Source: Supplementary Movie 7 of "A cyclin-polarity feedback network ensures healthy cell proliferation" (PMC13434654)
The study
The authors ask how cell polarity, which sets where a bud grows, is coordinated with the cell cycle in Saccharomyces cerevisiae. They use a mutant, bem1lip cdc24lip, with charge-swap mutations in the membrane-lipid binding sites of Bem1 (a scaffold) and Cdc24 (an activator of the polarity GTPase Cdc42).

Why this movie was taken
To follow the spindle, the nucleus and budding in the same living cells, not synchronized beforehand. Left (A): wild type. Right (B): bem1lip cdc24lip mutant. White: Venus-Tub1 (microtubules) and Spc42-GFP (spindle pole bodies), shown in the same colour. Red: Pus1-mRuby2 (nucleoplasm). Grey: transmitted-light view of the cell. Fluorescence images are maximum-intensity projected z-stacks from a spinning disk microscope. The clock is hours:minutes; both panels start at 00:00, and in the last frame A reads 02:00 and B reads 02:20. There are 71 frames, so about 2 min apart (inferred). Scale bar 5 µm.

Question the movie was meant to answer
How do the microtubules, spindle pole bodies, nucleus and cell outline change over time in each strain, and do the two strains differ?

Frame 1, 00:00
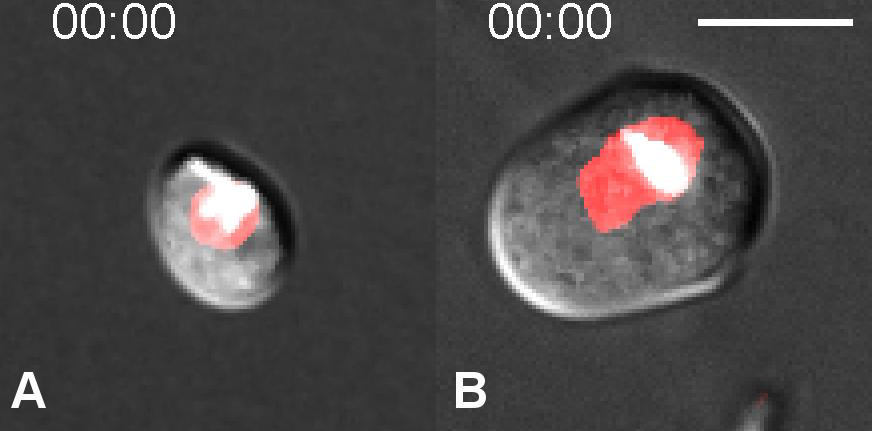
A budding yeast cell normally couples two programmes. G1 cyclin-CDK activity triggers DNA replication and spindle pole body duplication, and also lets Cdc24 activate Cdc42 at a single cortical site. Bem1 binds Cdc24 and reinforces that site, and actin-directed secretion then builds the bud there. Mitosis is closed: the spindle forms inside an intact nuclear envelope between two embedded pole bodies, while cytoplasmic microtubules steer the nucleus to the bud neck. Weakening the membrane binding of Bem1 and Cdc24 tests whether the nuclear cycle waits when polarity is compromised.

The wild-type cell is unbudded and small, about 5 µm long, with a compact nucleus. Its microtubules converge on a bright focus at the nucleus and reach the cell's narrow end, so it is probably in G1, with cytoplasmic microtubules probing the cortex.

The mutant also has no visible bud, yet it is about 9 µm across, which suggests it has kept growing without directing growth into a bud. A thick microtubule bar about 2.5 µm long crosses its enlarged, irregular nucleus, consistent with a short bipolar spindle assembled without a bud. Tubulin and Spc42 share one saturated signal, so the poles cannot be counted, and only later elongation would confirm this.

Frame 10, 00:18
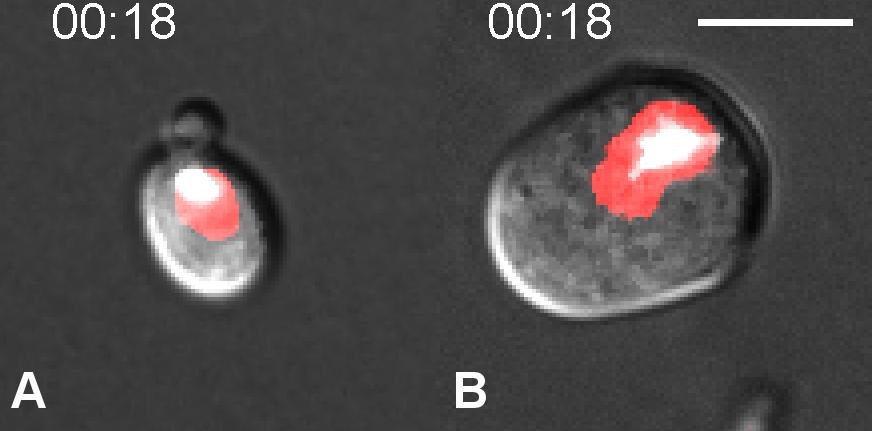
The wild-type cell has passed Start and turned polarity into growth. A small bulge appears at its narrow end around 00:08, is a clear bud by 00:12, and is about 1.5 µm wide at 00:18. Active Cdc42 has presumably gathered there, directing actin cables and secretory vesicles to one patch. Its microtubule arms pointed toward this end before the bulge appeared. They now form a compact focus on the nucleus's bud-facing side, probably because Kar9-guided cytoplasmic microtubules hold a pole body toward the bud.

The mutant makes no bud and barely changes outline. Its microtubules stay dynamic: arms reach from the nucleus toward different parts of the cortex and vanish within minutes, while the central mass keeps reorienting. Without a bud, they probably lack a stable cortical target. The mass shifts between bar, star and compact forms without lasting elongation. This weakens my spindle reading: tilt could explain some of it, but so could one focus, or unseparated poles, with several microtubule bundles.

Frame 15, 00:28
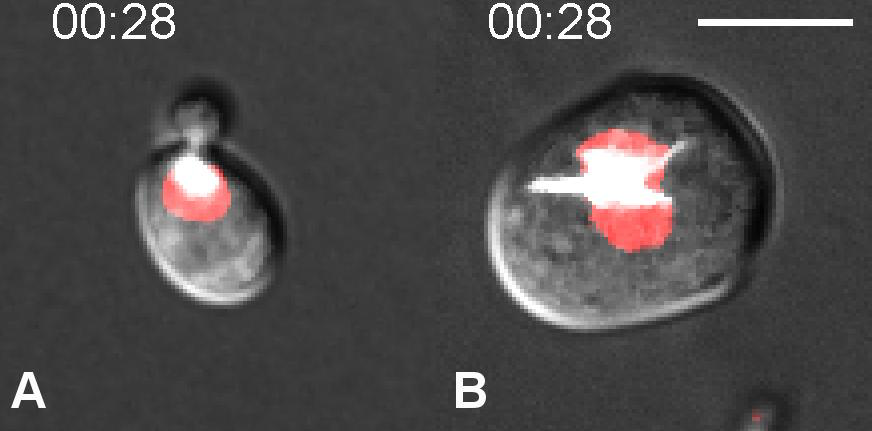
The wild-type cell is now aligning its nucleus for division through the bud neck. Its bud grows slightly, to nearly 2 µm, while the nucleus moves up against the neck with the tubulin/Spc42 focus leading. The focus points into the neck at 00:24 and again at 00:28, so cytoplasmic microtubules probably enter the bud and are guided along its actin cables. The focus stays compact, so any spindle is still short.

The mutant remains unbudded, but its microtubules look more spindle-like. At 00:22 a thick bar spans the nucleus, with a thin microtubule leaving one end. By 00:28 arms project from opposite sides, the longer reaching well into the cytoplasm. This partly restores my bipolar reading, although one branched focus remains possible and the bar has not lastingly elongated. The nucleus meanwhile moves about 1 µm toward the cell centre, mostly after 00:24, perhaps pulled by cortical dynein or pushed by growing microtubules. Its two apparent lobes are not division, because the microtubule signal covers the nucleoplasm between them.

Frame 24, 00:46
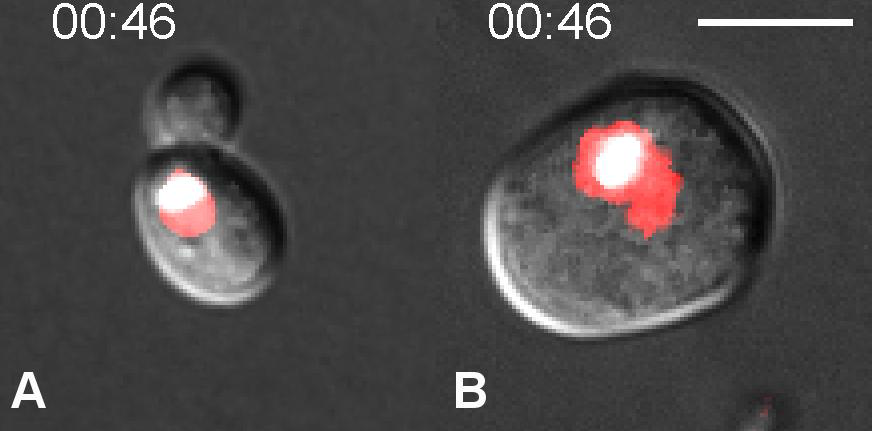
The wild-type cell keeps building its bud while nuclear division waits. Its bud widens from just under 2 to about 3 µm, so secretion is still feeding the daughter. The nucleus is not yet committed to the neck: its tubulin/Spc42 mass points there again at 00:36, then the nucleus backs off by about half a micrometre. The mass stays compact, mostly on the bud-facing side, as expected of a cell in S phase or with a short pre-anaphase spindle. Cytoplasmic microtubules probably lose and regain their hold at the neck.

The mutant still makes no bud. One microtubule arm keeps reaching toward the same side of the cell from 00:30 to 00:38, nearly to the cortex at first and with a brief shortening at 00:36, then is gone by 00:40. The nucleus does not move further that way, so the arm was probably not under sustained pull. Another arm appears on the opposite side at 00:44, and the mass ends as a compact oval at 00:46. A short spindle seen obliquely or a single focus both fit; there is no anaphase elongation. The nucleus bends into two lobes, but nucleoplasm remains continuous between them and only one holds the microtubule mass. This is nuclear deformation, perhaps from envelope expansion or a neighbouring vacuole, rather than division.

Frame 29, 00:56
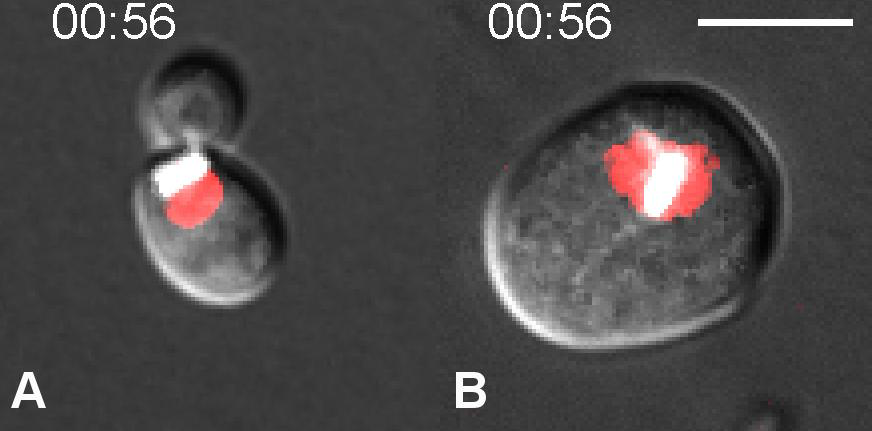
The wild-type cell is bringing a short spindle to the bud neck. Its microtubule mass points into the neck at 00:50, draws back slightly, then returns; at 00:54 and 00:56 a cytoplasmic microtubule runs through the neck into the bud. This is the clearest evidence yet for the link inferred earlier. By 00:56 the mass is a bar just under 2 µm long, typical of a pre-anaphase spindle, with one end at the neck but still oblique to the mother-bud axis. The nucleus stays in the mother.

The mutant's nucleus is moved by its own microtubules, with no bud to aim at. At 00:48 an arm extends to the cortex, and by 00:50 the nucleus has shifted almost 1 µm toward that side, as cortical dynein pulling would do. In the same step its two lobes become one mass and its projected area falls by about a fifth, so it rounded up or turned end-on; either way it had not divided. The tubulin/Spc42 mass is nearly round at 00:52 and a bar about 2.2 µm long at 00:56, with a faint microtubule extending from one end deep into the cytoplasm, which supports a tumbling short bipolar spindle. The cell has meanwhile swollen to about 8 µm along its shorter dimension, from 7.3 µm at the start, so growth continues without being focused.

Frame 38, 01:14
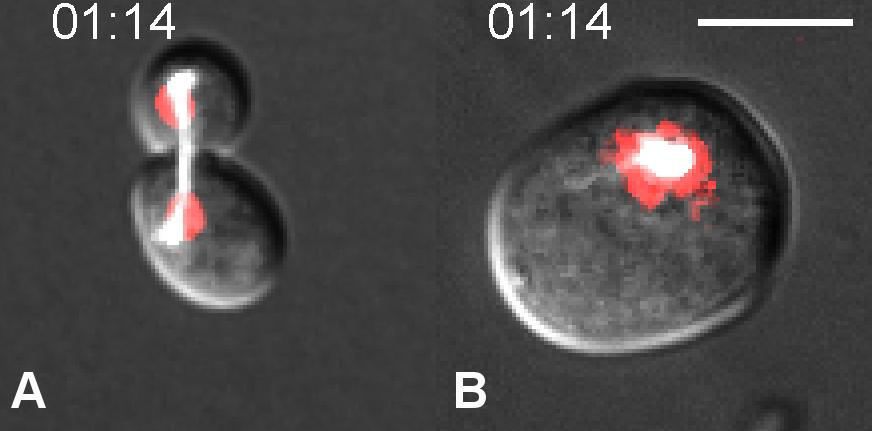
The wild-type cell has entered anaphase and delivered half its nucleus to the bud. Between 00:56 and 01:00 its short spindle swings onto the mother-bud axis with one pole entering the neck. A cytoplasmic microtubule reaches the bud tip at 01:02, so cortical dynein is probably pulling. The spindle lengthens from just under 2 to about 4 µm by 01:04, then more slowly to about 5.5 µm, probably as kinesin-5 slides midzone microtubules apart after separase cleaves cohesin. The nucleoplasm stretches through the neck, then forms separate masses by 01:08, although a thin envelope bridge may persist.

The mutant stays unbudded with one nucleus. Thin microtubules leave opposite ends of its bar at 01:00–01:02, strengthening the bipolar-spindle reading. The bar reaches about 3 µm by 01:04, swinging sharply, but shortens to a 2 µm oval by 01:14, so tilt or length fluctuation fits better than anaphase. The Swe1 morphogenesis checkpoint, which delays mitosis in unbudded cells, might be holding it there.

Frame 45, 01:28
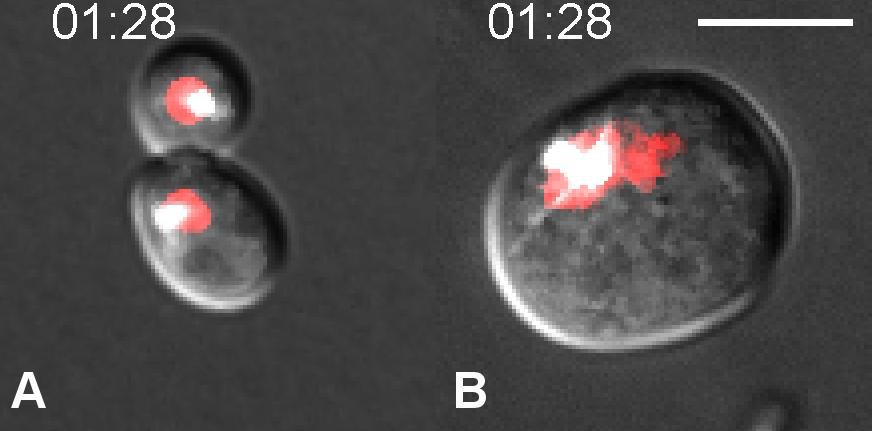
The wild-type cell is leaving mitosis. Its roughly 5.5 µm spindle holds its length while the midzone fades from 01:16 to 01:18, is a faint thread at 01:20 and is gone by 01:22. One nucleus and one microtubule focus remain in each compartment. With a pole now in the bud, the mitotic exit network has probably released Cdc14 and lowered CDK activity, so midzone crosslinkers detach and the interpolar microtubules depolymerize. The foci then shift around their nuclei as the cytoplasmic microtubules reorganize for G1. Membrane closure at the neck cannot be resolved.

The mutant, still unbudded, stretches its bar to over 3.5 µm at 01:18, curves it along the nuclear edge at 01:20, and shortens it to under 3 µm by 01:24. Thin microtubules from opposite ends again support bipolarity. The length resembles early anaphase, but nucleoplasm stays connected, so failed elongation or overlapping cytoplasmic bundles remain possible. Between 01:16 and 01:28 the nucleus drifts nearly 2 µm toward the side where an arm reaches the cortex, suggesting cortical pulling.

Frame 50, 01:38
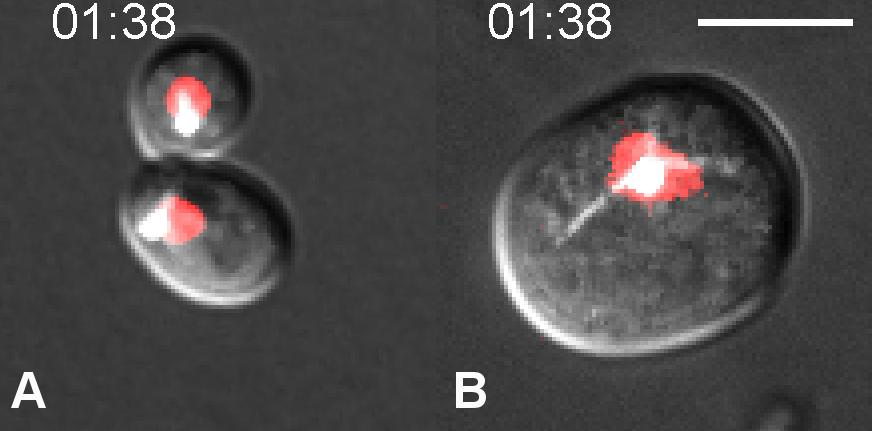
The wild-type mother and daughter now appear to begin separating. Between 01:36 and 01:38 the mother starts to pivot against its daughter, by about 10°, and the boundary between them sharpens, which suggests the septum has been partly digested, probably by Ace2-driven enzymes secreted from the daughter. Both nuclei remain compact, each with one focus. The daughter's focus turns toward the old neck by 01:32 and stays there; the mother's sweeps past the neck at 01:34–01:36 and then to the far side, further than the pivot explains. Their cytoplasmic microtubules are therefore still searching the cortex, as expected in early G1.

The mutant, still unbudded and mononucleate, again lengthens its bar to about 3 µm at 01:32–01:34, then shortens it to under 2 µm. This repeated reversal favours a tilting or fluctuating pre-anaphase spindle over mitotic progression; arms from opposite sides at 01:36 support bipolarity. The nucleus moves back over 1 µm between 01:28 and 01:36. Its original arm no longer clearly touches the cortex, while a faint microtubule from the other side extends to the opposite cortex at 01:32–01:34, so lost pulling on one side and new pulling on the other may act together.

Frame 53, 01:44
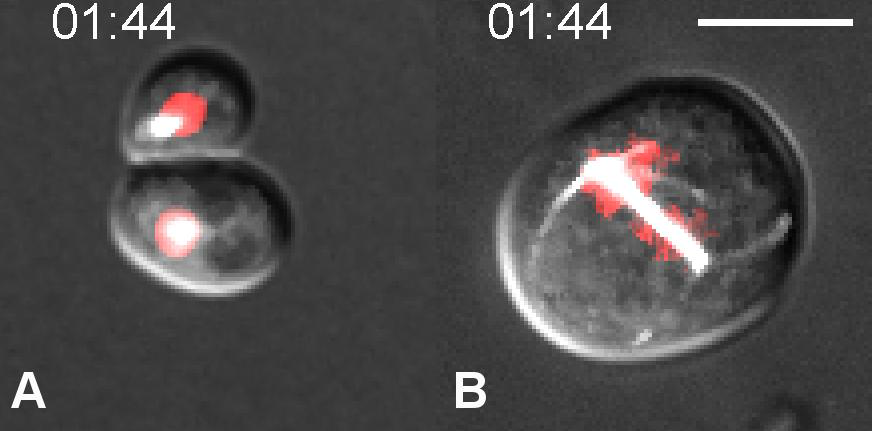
The mutant now appears to be entering anaphase without a bud. Its compact microtubule mass becomes a bar about 4.5 µm long by 01:40, appears shorter (about 3.3 µm) at 01:42, then reaches about 5 µm, close to wild-type anaphase length. The dip could be tilt or a brief recoil. Unlike before, the nucleoplasm is drawn out along the bar and thins midway by 01:44, though it is not clearly divided. Cytoplasmic microtubules run from opposite ends toward opposite cortex, so dynein may add pull to midzone sliding. Another microtubule extends beyond one end at 01:40; a curved segment then lies near the cortex and shrinks to a spot, probably detached and depolymerizing. If Swe1 was restraining this cell, that restraint is probably lifting.

The wild-type mother finishes its pivot by 01:40 and comes to lie flat against the daughter across a straight, sharp boundary, as expected once the septum has split and the two cells are held only loosely. Both then stay unbudded with compact nuclei, and the mother's focus still shifts around its nucleus, consistent with continued G1 cortical searching.

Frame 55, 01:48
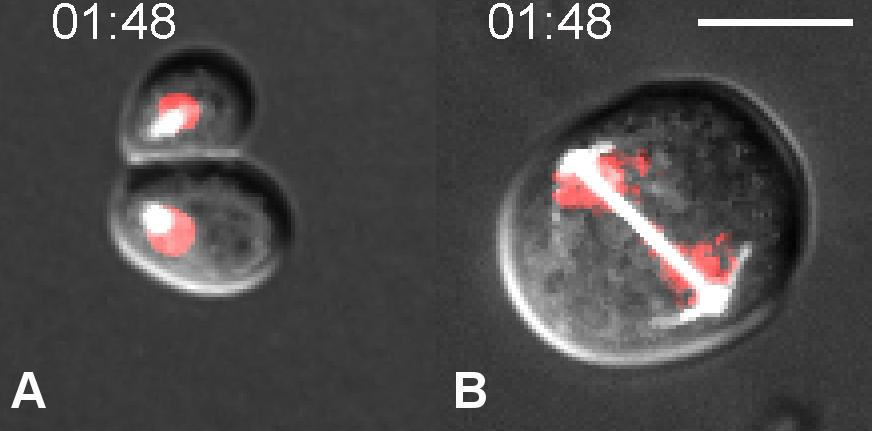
The mutant is now clearly in anaphase inside a single unbudded cell, confirming the tentative reading at 01:44. Its spindle jumps from about 5 to 6.7 µm by 01:46, then gains only about 0.4 µm by 01:48, a fast-then-slow course like wild type's but ending longer. The nucleoplasm gathers into one mass per end, with at most a thin bridge hidden by the spindle. Sustained elongation and nuclear partitioning imply cohesin has been cleaved, so any Swe1 delay did not hold.

Both poles now lie near opposite cortex. From one, cytoplasmic microtubules bend back along the cell edge, two of them splayed by 01:48; cortical dynein may be reeling them in, or midzone sliding may be driving the pole outward and bending them. With no bud for a pole to enter, the spindle position checkpoint (Kin4 restraining mitotic exit) could now keep the spindle extended.

The wild-type cells remain unbudded in apparent G1; the mother's focus shifts to its nuclear edge.

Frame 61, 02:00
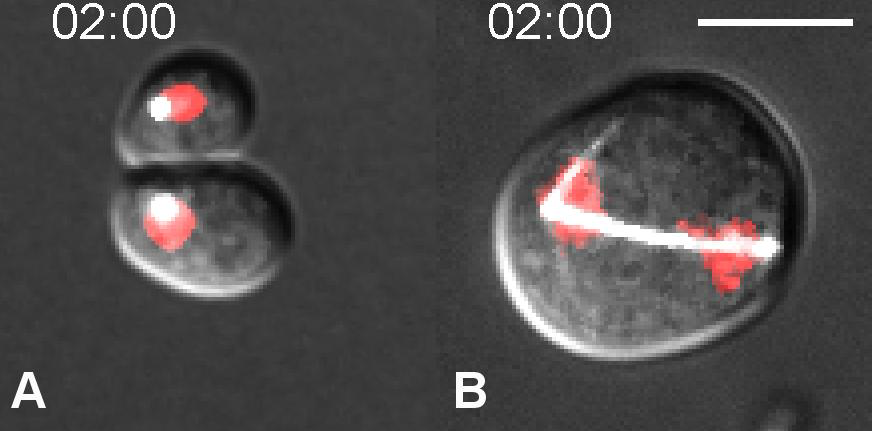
The mutant remains in late anaphase, its two nucleoplasmic masses held apart in one unbudded cell. Its spindle creeps from about 7 to 7.4 µm by 01:52, then almost stalls until it bows at 01:58, as if midzone sliding were pushing both poles against a confining cortex. By 02:00 it has swung nearly 30° and largely straightened to almost 8 µm. Cytoplasmic microtubules lie along the cortex beforehand, but not only ahead of the movement: one pole has bundles on both sides, and the other's run the opposite way until 01:56 and point along its later path only at 01:58. Cortical dynein could therefore have won a tug-of-war and released the bend, but sideways slipping of a buckled spindle would also explain the swing.

The midzone remains thick, so mitotic exit has not visibly begun. Spindle-position-checkpoint restraint remains possible, but about 20 min after elongation began, this spindle has lasted no longer than wild type's did, so a delay is not shown.

The wild-type mother and daughter stay unbudded with compact nuclei and small shifts of their microtubule foci, consistent with continued G1.

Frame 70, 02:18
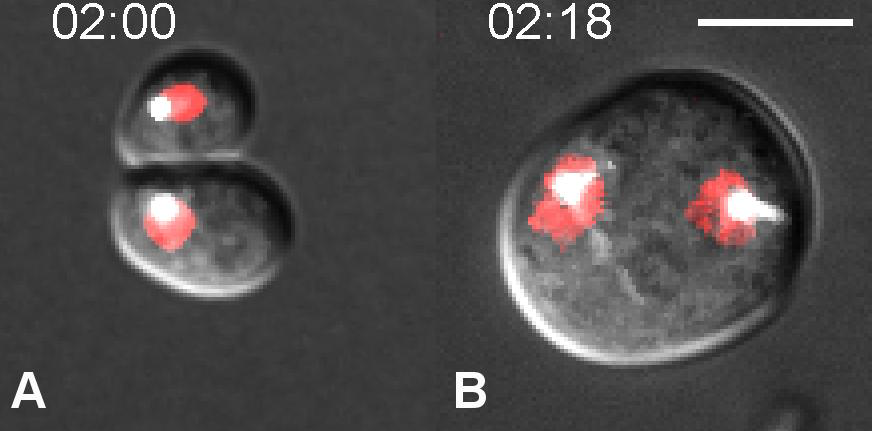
The mutant now leaves mitosis without budding and becomes binucleate. Its spindle is still about 8 µm long at 02:04, but the midzone has thinned nearer one nucleus. By 02:06 it has come apart, leaving a stub of about 3 µm on the other pole, and by 02:08 each nucleus has its own compact microtubule mass. As in wild type, falling CDK activity probably loosened the midzone crosslinkers and let the interpolar microtubules depolymerize. The nuclei then settle about 1 µm closer together, as if the spindle had been pushing them apart.

Disassembly comes 22–26 min after elongation began, against 20–24 min in wild type, so the two cannot be told apart at 2 min per frame. In budded cells, anaphase takes about 19 min when the spindle is aligned and about 66 min on average when it stays in the mother [PMC4887205]. This cell therefore shows no sign of spindle-position arrest. Perhaps Lte1, normally confined to the bud where it keeps Kin4 off the pole, can reach both poles here. No septum appears between the nuclei. Short arms keep changing direction, and a faint microtubule reaches into the cytoplasm at 02:18, consistent with renewed cortical searching.

The wild-type recording ended at 02:00.

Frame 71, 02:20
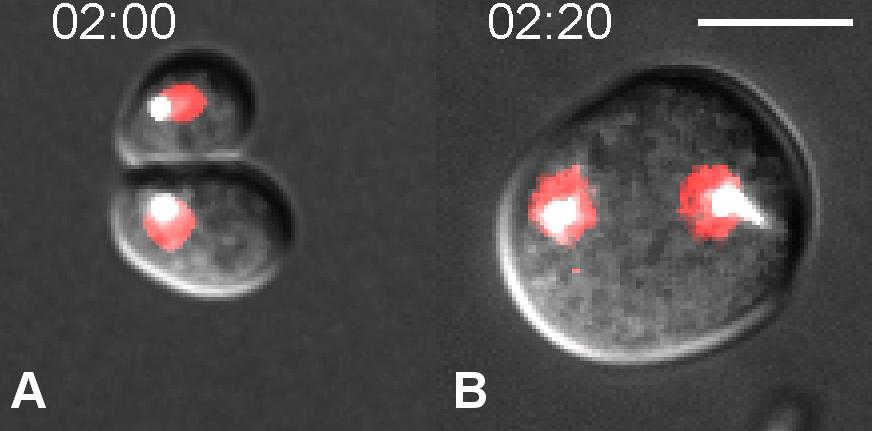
The mutant ends the recording as one unbudded, binucleate cell whose two microtubule arrays remodel independently, consistent with early G1. The faint microtubule that reached over 2 µm from one nucleus at 02:18 is gone by 02:20, fast enough to be catastrophe and shrinkage, although it may have been detached. That nucleus becomes rounder as its tubulin/Spc42 focus shifts about 1 µm to its opposite side, so the pole body has probably swung round with the nuclear envelope. The other nucleus keeps a roughly 1.5 µm arm toward the nearby cortex, only tilted. The nuclei stay about 5 µm apart, as expected with no spindle between them, and no septum or bud is visible.

In this pair of cells, the wild type divided its nucleus through a bud, whereas the mutant completed anaphase and spindle disassembly without one. Its nuclear cycle therefore did not strictly require budding; any checkpoint delay was only temporary. One asynchronous cell cannot show how long such a delay lasts.

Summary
Budding yeast normally coordinates polarity with division. Bem1 and Cdc24 concentrate active Cdc42 at one site, a bud grows there, and microtubules guide the closed-mitosis nucleus into it. The wild-type cell budded around 00:08, and its short spindle reached the neck by 00:56. Its spindle elongated from about 00:58–01:00 and delivered half the nucleus to the bud by 01:08. After spindle disassembly at 01:20–01:22, the mother pivoted against its daughter at 01:36–01:40, as if the septum had split, and both stayed unbudded, apparently in G1.

The mutant never budded but kept swelling, its longer dimension from about 9 to nearly 10 µm and its shorter one from about 7.3 to 8.5 µm, so growth continued without visible focusing. Its probable pre-anaphase spindle tumbled and fluctuated, and its nucleus shifted 1–2 µm toward whichever side an arm had reached the cortex (00:48–00:50, 01:16–01:28), perhaps because its cytoplasmic microtubules lacked a lasting anchor. Anaphase began around 01:40–01:44, partitioned the nucleoplasm by 01:48, and extended the spindle to about 8 µm by 02:04. The spindle came apart by 02:06, leaving an unbudded cell with two nuclei, each with its own microtubule array.

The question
The movie answers clearly for these two cells. The wild type coupled budding, spindle alignment through the neck and nuclear division (00:08–01:22). The mutant elongated its spindle, divided its nucleus and disassembled the spindle inside one unbudded outline (01:40–02:08; two nuclei at 02:20). The strains therefore differ in budding and in where nuclear division occurs, while the mutant still completes anaphase.

The answer is partial for individual pole bodies, which share a saturated signal with tubulin. Another movie of the study (Supplementary Movie 6), where pole bodies have their own label, shows an unbudded mutant cell with two separate poles that later becomes binucleate, which supports the bipolar reading here. It is also partial for timing. With one asynchronous cell per strain and an unknown mutant start, this movie cannot measure a checkpoint delay, show how common this outcome is, or show what Cdc42 was doing.

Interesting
1. The mutant disassembled its spindle 22–26 min after elongation began, much as in wild type (20–24 min), although no pole had entered a bud. In budded cells, spindles that stay in the mother hold anaphase for about 66 min on average [PMC4887205]. The spindle position checkpoint may be ineffective without a bud, perhaps because Lte1 reaches the poles. The event is clear, the cause a guess. Imaging Lte1, Kin4 and Cdc14 release, and deleting *KIN4* or *LTE1* in the mutant, would test this.

2. The mutant spindle reached about 8 µm, against 5.5 µm in wild type, and bowed before swinging nearly 30°. Cell size may limit anaphase length, and cortical dynein or simple buckling could turn the spindle, since microtubules lay on both sides of one pole. Confidence is moderate for length and low for dynein. Comparing enlarged wild-type cells and *dyn1Δ* mutants in three dimensions would help.

3. The mutant nucleus was elongated or lobed for most of the time up to 00:48, then appeared as one rounder mass at 00:50, in the same step as it moved toward the cortex. Envelope expansion continues during mitotic delays and vacuoles can remodel the nucleus [PMC10298490], but the change could also be an elongated nucleus turning end-on. Confidence is low. Envelope, nucleolar and vacuole markers in three dimensions would distinguish these.

